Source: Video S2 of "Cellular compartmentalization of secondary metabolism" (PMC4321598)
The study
The review discusses where in the cell filamentous fungi make penicillin, aflatoxin and trichothecene toxins, and how these compounds may be moved and exported. One part concerns the plant pathogen Fusarium graminearum, which makes trichothecenes.

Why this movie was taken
To follow a toxin-making enzyme and a predicted toxin transporter together in living cells. The strain is grown in trichothecene-inducing conditions. Red is TagRFP-T-tagged trichodiene oxygenase, a trichothecene biosynthetic enzyme; the authors call the red structures toxisomes. Green is GFP-tagged Tri12p, a predicted membrane transporter; the authors call the green structures vacuoles and vesicles. Yellow means both signals overlap. Single panel, merged colours, one hypha, spinning disc confocal. Solid and dashed white arrows, drawn by the authors, mark two kinds of site to watch. Scale bar 10 µm. Frame interval and total duration are not stated, and no clock is printed.

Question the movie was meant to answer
How are the red and green structures arranged and how do they behave over time, relative to each other and to the cell edge?

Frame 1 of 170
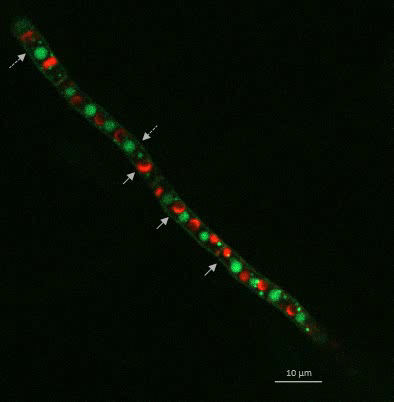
This Fusarium graminearum hypha has its trichothecene pathway switched on and appears to keep synthesis and transport in separate compartments. Trichodiene oxygenase, a cytochrome P450, oxidises trichodiene early in toxin synthesis; later work places it in remodelled endoplasmic reticulum, whose crescents and spheres outline nuclei while smaller ovoids do not [PMC5347122]. Tri12p is a predicted major facilitator transporter, thought to move toxin across membranes for export or storage. The movie asks whether the two compartments meet, and whether Tri12p vesicles travel between toxisomes, vacuoles and the plasma membrane.

At the start, toxisomes and Tri12p vacuoles, most 2–3 µm across, alternate nearly in single file. Faint cross-walls divide the hypha into cells: one below the uppermost toxisomes, one just past the uppermost solid arrow and one at the lowest solid arrow. Toxisomes are the nearest large bodies on both sides of each wall, so neighbouring toxisomes there belong to different cells. Several toxisomes form crescents or partial rings, as expected if the enzyme sits in membrane curved around an unlabelled body, possibly a nucleus. Tri12p-GFP fills the vacuoles rather than only rimming them, so some tagged protein, or GFP cleaved from it, has probably entered the lumen for turnover. Tri12p also faintly outlines the cell edge, consistent with plasma membrane, although walls show in both channels and may add autofluorescence. Overlap is confined to small spots, including the tip of the toxisome at the lowest solid arrow and the dim last toxisome. That shows proximity, but neither fusion nor toxin transfer, since toxin itself is unlabelled.

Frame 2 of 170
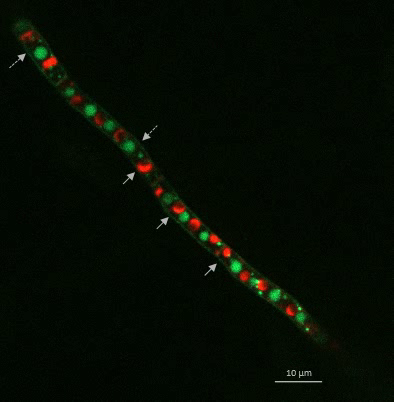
The hypha keeps its toxisomes and Tri12p vacuoles in place over this single interval: each holds its position, size and neighbours, and the toxisome crescents keep their orientation. The vacuoles span roughly half to two-thirds of the hypha's 4 µm width and the largest toxisomes nearly all of it, so crowding probably limits their movement, perhaps helped by attachment to the cytoskeleton or, for toxisomes, continuity with the rest of the endoplasmic reticulum.

The small Tri12p vesicles shift only slightly, including those between the uppermost toxisomes and the nearest cross-wall and those at the far-end periphery. That is no more than local jiggling or focus drift could give, so it does not yet show motor-driven transport. The vesicles touching toxisomes stay put, and the overlap spot near the lowest solid arrow persists. Contact therefore outlasts one frame, which makes a chance pass less likely, but with an unknown interval it cannot distinguish tethering from slow diffusion.

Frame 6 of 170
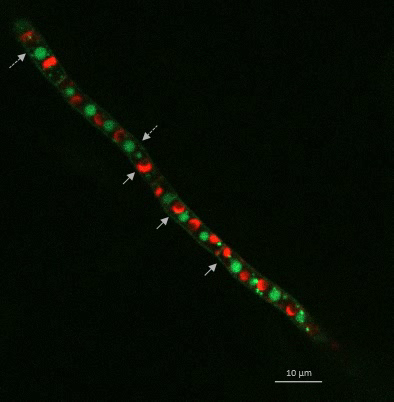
The hypha now shows a clear difference in mobility: toxisomes and large Tri12p vacuoles hold their order while the small Tri12p vesicles rearrange around them. Beyond the lowest solid arrow, vesicles clustered against one toxisome change spacing over successive frames, ending as several separate dots along its edge toward the plasma membrane. Their overlap with the enzyme shrinks but they stay close, as expected of loose association rather than fusion. Near the far end, peripheral vesicles shift along the cell edge until one lies against a Tri12p vacuole. It could be docking for delivery, but no merging is visible, and it may simply lie above or below the vacuole.

A small Tri12p spot also appears on the toxisome nearest the upper end, by arrival or by entering the focal plane. These moves are short and not clearly directed, so confined diffusion in crowded cytoplasm explains them as well as motor transport. Near the lowest solid arrow the overlap dims, but a Tri12p dot stays at the toxisome's tip, having shifted only slightly toward the vacuole, so the contact is loose rather than lost.

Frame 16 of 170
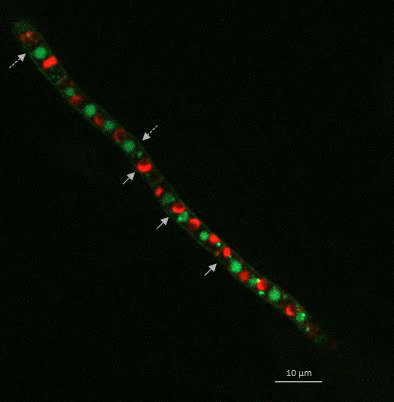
The small Tri12p vesicles keep moving between the surfaces of fixed neighbours, and more of them now lie against Tri12p vacuoles. Near the far end, the peripheral vesicle noted earlier backs off toward the crescent toxisome, then returns and finishes as a bright spot within the vacuole's outline. A similar spot appears at the edge of the vacuole beside the middle solid arrow. Both remain distinct and neither vacuole visibly enlarges, so these fit vesicles touching or lying over the vacuole better than completed fusion. Delivery of transporter or toxin to the vacuole remains a guess.

At the toxisome beyond the lowest solid arrow, the scattered vesicles regroup into one cluster on the vacuole-facing side and another toward the plasma membrane. They stay local, as crowding or weak tethering would predict. At the lowest solid arrow, two vesicles sit on opposite sides of the cross-wall. The one beside the upper toxisome hardly moves, while the one at the lower toxisome's tip drifts about 0.5 µm toward the vacuole. The wall separates them into different cells, so it probably restricts the first vesicle as much as any tether does.

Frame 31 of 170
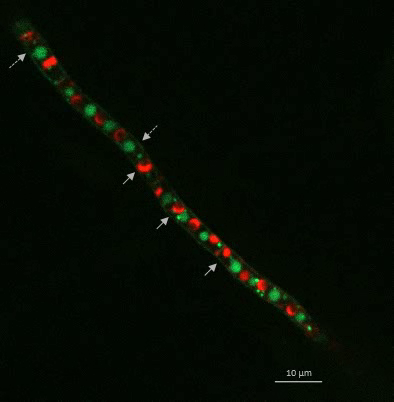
The small Tri12p vesicles can leave a vacuole as well as approach it. Near the far end, the bright spot on the vacuole slips off its plasma-membrane-side edge and moves step by step, over about 3 µm in six frames, to the next toxisome along. A Tri12p dot has been sitting on that toxisome since the start; the arriving vesicle closes on it and the two become one brighter spot. The move is direct enough to suggest transport along a track, and earlier work found Tri12p vesicle movement to depend on actin [PMC3646755]. The vacuole neither enlarges nor brightens, so its contact with the vesicle looks transient. Whether the two dots fuse or only lie together cannot be told. The vesicle at the middle solid arrow stays distinct on its vacuole's edge, again without merging.

Beyond the lowest solid arrow, the cluster on the toxisome's plasma-membrane side separates into discrete dots but remains local, whereas the vesicle just above the cross-wall holds its place. Below the uppermost toxisomes, the dots disperse or leave focus, exposing a dark space that ends at the cross-wall, perhaps occupied by a vacuole with little GFP inside.

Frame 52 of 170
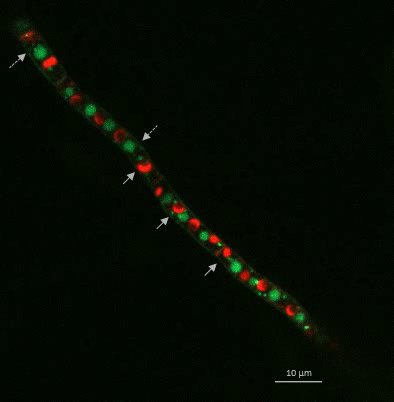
The Tri12p vesicles keep exchanging positions locally, and contact with a vacuole continues without visible fusion. At the middle solid arrow, the bright vesicle on the vacuole's edge dims and reappears over several frames. Late in the interval a second, fainter dot shows nearer the plasma membrane while the first is still visible, so there are two vesicles rather than one on its way outward. The vacuole gains no obvious size or signal, although a small vesicle's contents might add too little to notice.

Beyond the lowest solid arrow, vesicles on the toxisome's plasma-membrane side gather and spread again, while the vacuole-facing cluster persists. The vesicle above the cross-wall also stays put, held by the wall, a tether or both. Just beyond the lower dashed arrow, a larger Tri12p body moves about 1 µm toward the crescent toxisome early on and stops there. At the far end, the two dots that came together remain a single, sometimes elongated signal that slides slowly across the toxisome toward the vacuole. No vesicle makes a run here comparable to the earlier 3 µm move, while toxisomes and vacuoles keep their order.

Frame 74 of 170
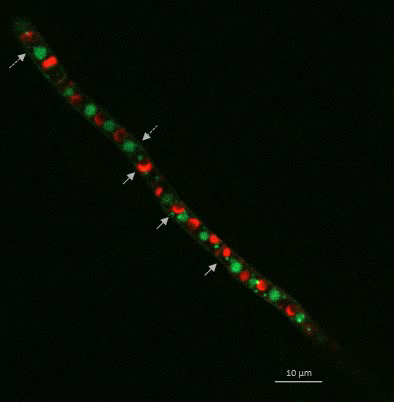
The Tri12p vesicles repeatedly revisit vacuole surfaces rather than making one-way deliveries. At the far end, the joined signal slides from the last toxisome to the neighbouring vacuole's edge, touches it for several frames, then returns to the toxisome. There it separates into two dots: one moves onto the vacuole's edge and the other stays on the toxisome. The two vesicles had therefore probably lain side by side rather than fused, and the back-and-forth movement recalls the oscillation between toxisome and vacuole described earlier for Tri12p vesicles [PMC3646755]. At the middle solid arrow, a bright vesicle is again distinct on the vacuole's edge, while another persists, with varying brightness, between the vacuole and the plasma membrane. Neither vacuole visibly enlarges, so fusion remains unproven.

Near the lowest solid arrow, the vesicle above the cross-wall dims, brightens and ends about 1 µm from its starting place, still beside the upper toxisome. On the other side of the wall, the dot between the lower toxisome's tip and its vacuole becomes distinct again. The overlap at the next vesicle-rich toxisome persists on its vacuole-facing side, suggesting a lasting contact site, possibly tethered, while toxisomes and vacuoles remain in order.

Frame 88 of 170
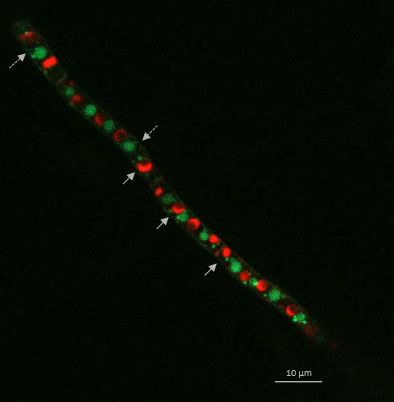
The Tri12p vesicles are collecting around vacuole surfaces without visibly fusing with them, and some now travel between organelles. At the far end, the dim vesicle leaves the last toxisome and moves in a few frames to the neighbouring vacuole's edge, where it stays. Further dots then become distinct around the same vacuole; they could be a cluster coming apart or vesicles entering focus, but their staying separate argues against rapid merging. At the vesicle-rich toxisome, a vesicle leaves the plasma-membrane side near the end and reaches the next toxisome toward the uppermost end, about 3 µm away, in four frames. Another starts along the cell edge from the vacuole at the lower dashed arrow. Small dots also appear beside the vacuole at the uppermost dashed arrow, on its plasma-membrane side; no delivery to the cell edge is seen.

Above the cross-wall at the lowest solid arrow, the vesicle signal briefly resolves into several dots and ends closer to the upper toxisome. At the vesicle-rich toxisome, the overlap recedes until the bright spot sits mostly on the adjacent vacuole, so the contact I called lasting is looser than I suggested. Toxisomes and vacuoles keep their order.

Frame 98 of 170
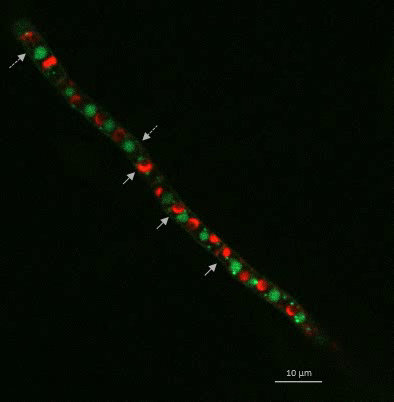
The Tri12p vesicles now make sustained runs along the cell edge, the first clear sign of directed transport. Between the dashed arrows, one vesicle travels about 5 µm toward the uppermost end in ten frames, leaving the lower dashed arrow's vacuole behind and passing a ring-shaped toxisome and part of the next vacuole without reversing. Below the lowest solid arrow, the vesicle from the vesicle-rich toxisome moves back and forth beside the next toxisome, then runs along its plasma-membrane side onto the near edge of the following vacuole. Near the far end, a dot separates from beside a vacuole and moves about 3 µm in four frames to the cell edge next to the crescent toxisome, where it stops. Such persistence is unlike confined diffusion and fits motor movement; earlier work found Tri12p vesicle motility to require actin [PMC3646755].

Above the cross-wall at the lowest solid arrow, the main dot shifts toward the plasma membrane, while a second dot shows at the upper toxisome's edge. At the far end, a dot moves from the vacuole's edge onto the last toxisome late on, while the others stay separate. The dots beside the uppermost dashed arrow are gone, without evidence of export. Toxisomes and vacuoles keep their order.

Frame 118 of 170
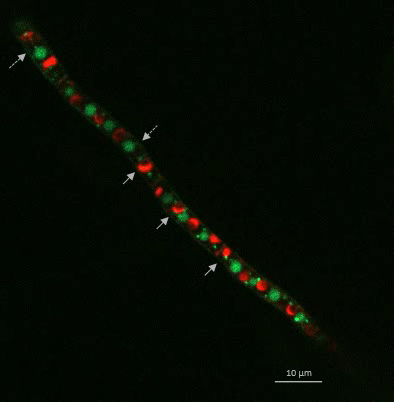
The Tri12p vesicles run between organelles in both directions within a cell, and a vacuole contact again ends without fusion. Just beyond the lowest solid arrow, the vesicle on the vacuole's lower edge skirts around it and within five frames reaches the next toxisome's tip, completing a trip of about 7 µm. It joins the dot already there, and the brighter signal overlaps the tip. It stops on its own side of the cross-wall. Between the dashed arrows, the long run ends beside a toxisome after about 8 µm, and a second vesicle travels roughly 4.5 µm the opposite way to the same place. Traffic is therefore not one-way, as expected if tracks can carry vesicles both ways.

Above the cross-wall, the main dot leaves the upper toxisome and moves about 3 µm in three frames, along the plasma-membrane side, to the flank of the next vacuole. The second dot at the toxisome's edge becomes distinct and takes its place. At the far end, the toxisome's dot drifts back to the vacuole's edge, while vacuole-side dots stay separate. At the vesicle-rich toxisome, overlap returns and then resolves into a dot on its rim. Toxisomes and vacuoles keep their order; no vesicle visibly fuses or leaves the cell.

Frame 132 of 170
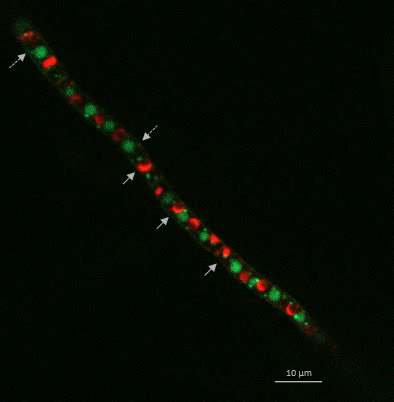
The Tri12p vesicles keep exchanging sites. Near the lowest solid arrow, the vesicle that had moved to the vacuole's flank runs on about 3 µm in four frames toward the uppermost end, to the plasma-membrane side of the next toxisome. The dot that replaced it above the cross-wall draws onto the upper toxisome's edge and overlaps it, so that little separate signal remains there. On the other side of the wall, the bright overlap at the lower toxisome's vacuole-facing tip lasts for most of the interval, then shrinks to a small spot, so this contact too may be reversible.

Just past the uppermost solid arrow, a dot between the crescent toxisome and the cross-wall becomes brighter and stays close, with a fainter one nearby; vesicles may be gathering there, or entering focus. Another dot appears on the plasma-membrane side of a vacuole between the dashed arrows, without visible export.

At the far end, the bright vacuole-side signal moves toward the crescent toxisome and dims, while the vacuole does not enlarge, so fusion remains unproven. Toxisomes and vacuoles keep their order.

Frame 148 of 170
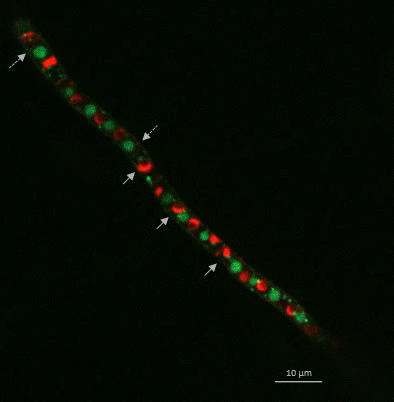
The Tri12p vesicles keep changing how they contact toxisomes. At the lowest solid arrow, the small overlap spot on the lower toxisome's tip fades while Tri12p signal spreads over the toxisome itself, then declines. The vesicle more likely slid above or beneath the toxisome than merged with the neighbouring vacuole, which gains no obvious signal or size. At the vesicle-rich toxisome, a small overlap spot persists on the vacuole-facing rim.

Just past the uppermost solid arrow, the fainter companion dot is lost, while the bright dot drifts less than 1 µm away from the crescent toxisome, toward the cross-wall. That weakens my suggestion that vesicles were gathering there. The dot between the dashed arrows is also gone, without visible export.

At the far end, the signal on the vacuole's toxisome-facing side slides toward the crescent toxisome and overlaps it, leaving a different dot, on the vacuole's opposite edge, as the brightest. Separate dots remain along the nearby plasma membrane. Toxisomes and vacuoles keep their order.

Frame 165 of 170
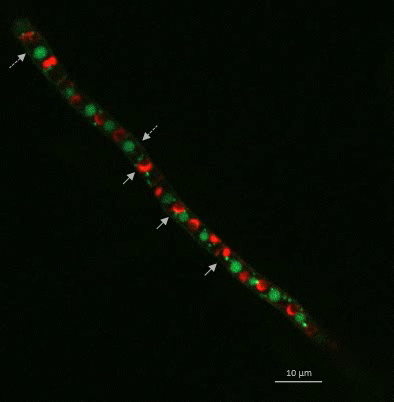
The Tri12p vesicles return to particular toxisome surfaces, so some contact sites appear to be favoured even though individual contacts are brief. At the lowest solid arrow, the dot re-emerges at the side of the lower toxisome, settles on its vacuole-facing tip for much of the interval, then resolves into a separate dot between the tip and the vacuole. Repeated appearances at one place suggest weak tethering or a confining pocket beside the cross-wall, with movement in depth possibly adding to the flicker. The overlap on the vesicle-rich toxisome's rim also persists and brightens.

On the other side of the wall, a vesicle moves past the vacuole's flank and back to the space beside the wall, covering over 3 µm in about four frames along the plasma-membrane side. This retraces, in reverse, the route of the earlier departure, so the same path probably serves both directions. At the far end, Tri12p signal first lies in the hollow of the crescent toxisome; late on, a bright dot appears on the vacuole's near edge and rolls about 2.5 µm around it in three frames to meet the dot on the other side. The vacuole is unchanged. Past the uppermost solid arrow, the single dot becomes two, one against the crescent toxisome. No vesicle visibly fuses, and toxisomes and vacuoles keep their order.

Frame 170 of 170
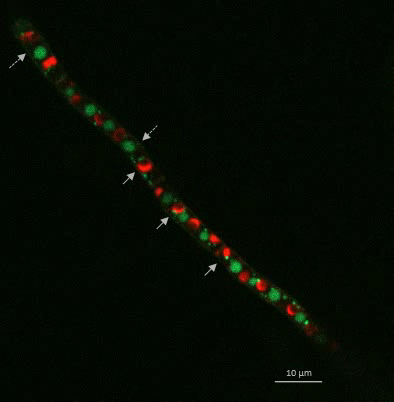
The Tri12p vesicles keep revisiting their favoured sites as the movie ends. At the lowest solid arrow, the dot between the lower toxisome's tip and its vacuole stays put for most of the interval, then overlaps the tip again in the last frame, supporting weak tethering or confinement there. At the vesicle-rich toxisome, the bright overlap contracts to a small spot on the rim. Past the uppermost solid arrow, the two dots remain, but the nearer one now lies slightly off the crescent. At the far end, the two dots that met move together to the edge of the last toxisome, about 1 µm, and return as one bright spot to the vacuole's outer edge. Dots along the nearby plasma membrane change spacing without visible export.

Over the whole movie, toxisomes and vacuoles stay separate and ordered while small Tri12p vesicles make repeated, reversible contacts with both. Most moves are local, but some vesicles run 3–8 µm along the cell edge, in either direction, and none is seen to cross a cross-wall. That arrangement could let vesicles carry toxin between compartments within a cell, but neither cargo transfer nor fusion is shown.

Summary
This *Fusarium graminearum* hypha keeps a toxin-making enzyme and a predicted toxin transporter in largely separate compartments, with small transporter vesicles moving between them. Toxisomes carrying trichodiene oxygenase, several of them crescents or rings, roughly alternate with Tri12p-filled vacuoles. Three faint cross-walls divide the hypha into cells, each wall flanked by toxisomes. Toxisomes and vacuoles keep their order from frame 1 to frame 170 (no clock is given), probably held by crowding or attachment.

Tri12p vesicles rearrange visibly by frame 6. At the far end, one leaves a vacuole and joins a dot on the last toxisome in frames 21–27; the pair moves to the vacuole and back, then separates at about frame 72. Longer runs follow: about 8 µm along the cell edge between the dashed arrows (frames 86–103), with another of about 4.5 µm the opposite way, and about 7 µm from beside the vesicle-rich toxisome to the toxisome tip at the lowest solid arrow (frames 94–103). No vesicle is seen to cross a wall, and no fusion or export is evident. The vesicles could carry toxin or transporter between compartments, but only the two proteins are labelled, so this remains a hypothesis.

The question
The movie answers the question partly. It clearly shows the arrangement: toxisomes and Tri12p vacuoles are separate, nearly stationary neighbours (compare frames 1, 88 and 170), and Tri12p faintly outlines the cell edge. Small Tri12p vesicles are the mobile element. They linger beside toxisomes and vacuoles, overlap toxisomes only in small spots, and sometimes run several micrometres near the plasma membrane in either direction. Their contacts with toxisomes and vacuoles are often reversible (frames 16–27, 60–77, 103–165). The movie does not establish fusion, toxin transfer, export or a net direction. One focal plane and an unknown interval limit tracking, and GFP in the vacuoles fades by about 10–30%, so a small gain from fusion could be missed. Earlier work with the same two tagged proteins reported apparent fusion with vacuoles [PMC3646755].

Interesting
First, some vesicles make persistent runs in both directions, and one site is left and re-entered by the same route (frames 103–106 and 157–161). I am confident that these runs are directed, but not of the motor. Earlier work found that latrunculin A reversibly stops Tri12p vesicles, implicating actin [PMC3646755]. Timed volumetric tracking with and without latrunculin or a microtubule inhibitor would test this here.

Second, the cross-walls explain why two toxisomes sit together at the lowest solid arrow: they belong to neighbouring cells. The vesicles on either side never mix, so confinement there need not mean tethering. Whether pores let any vesicle through is unknown. A wall stain and photoconverting Tri12p in one cell would show any passage.

Third, Tri12p-GFP fills vacuoles that differ in brightness, the one just upstream of the middle solid arrow staying dim, and vesicles around them stay distinct. Turnover rate, vacuole age or focus could explain the difference; I am confident of the filling, unsure of its cause. Blotting for free GFP, blocking vacuolar proteases and adding a lumen dye would test it.

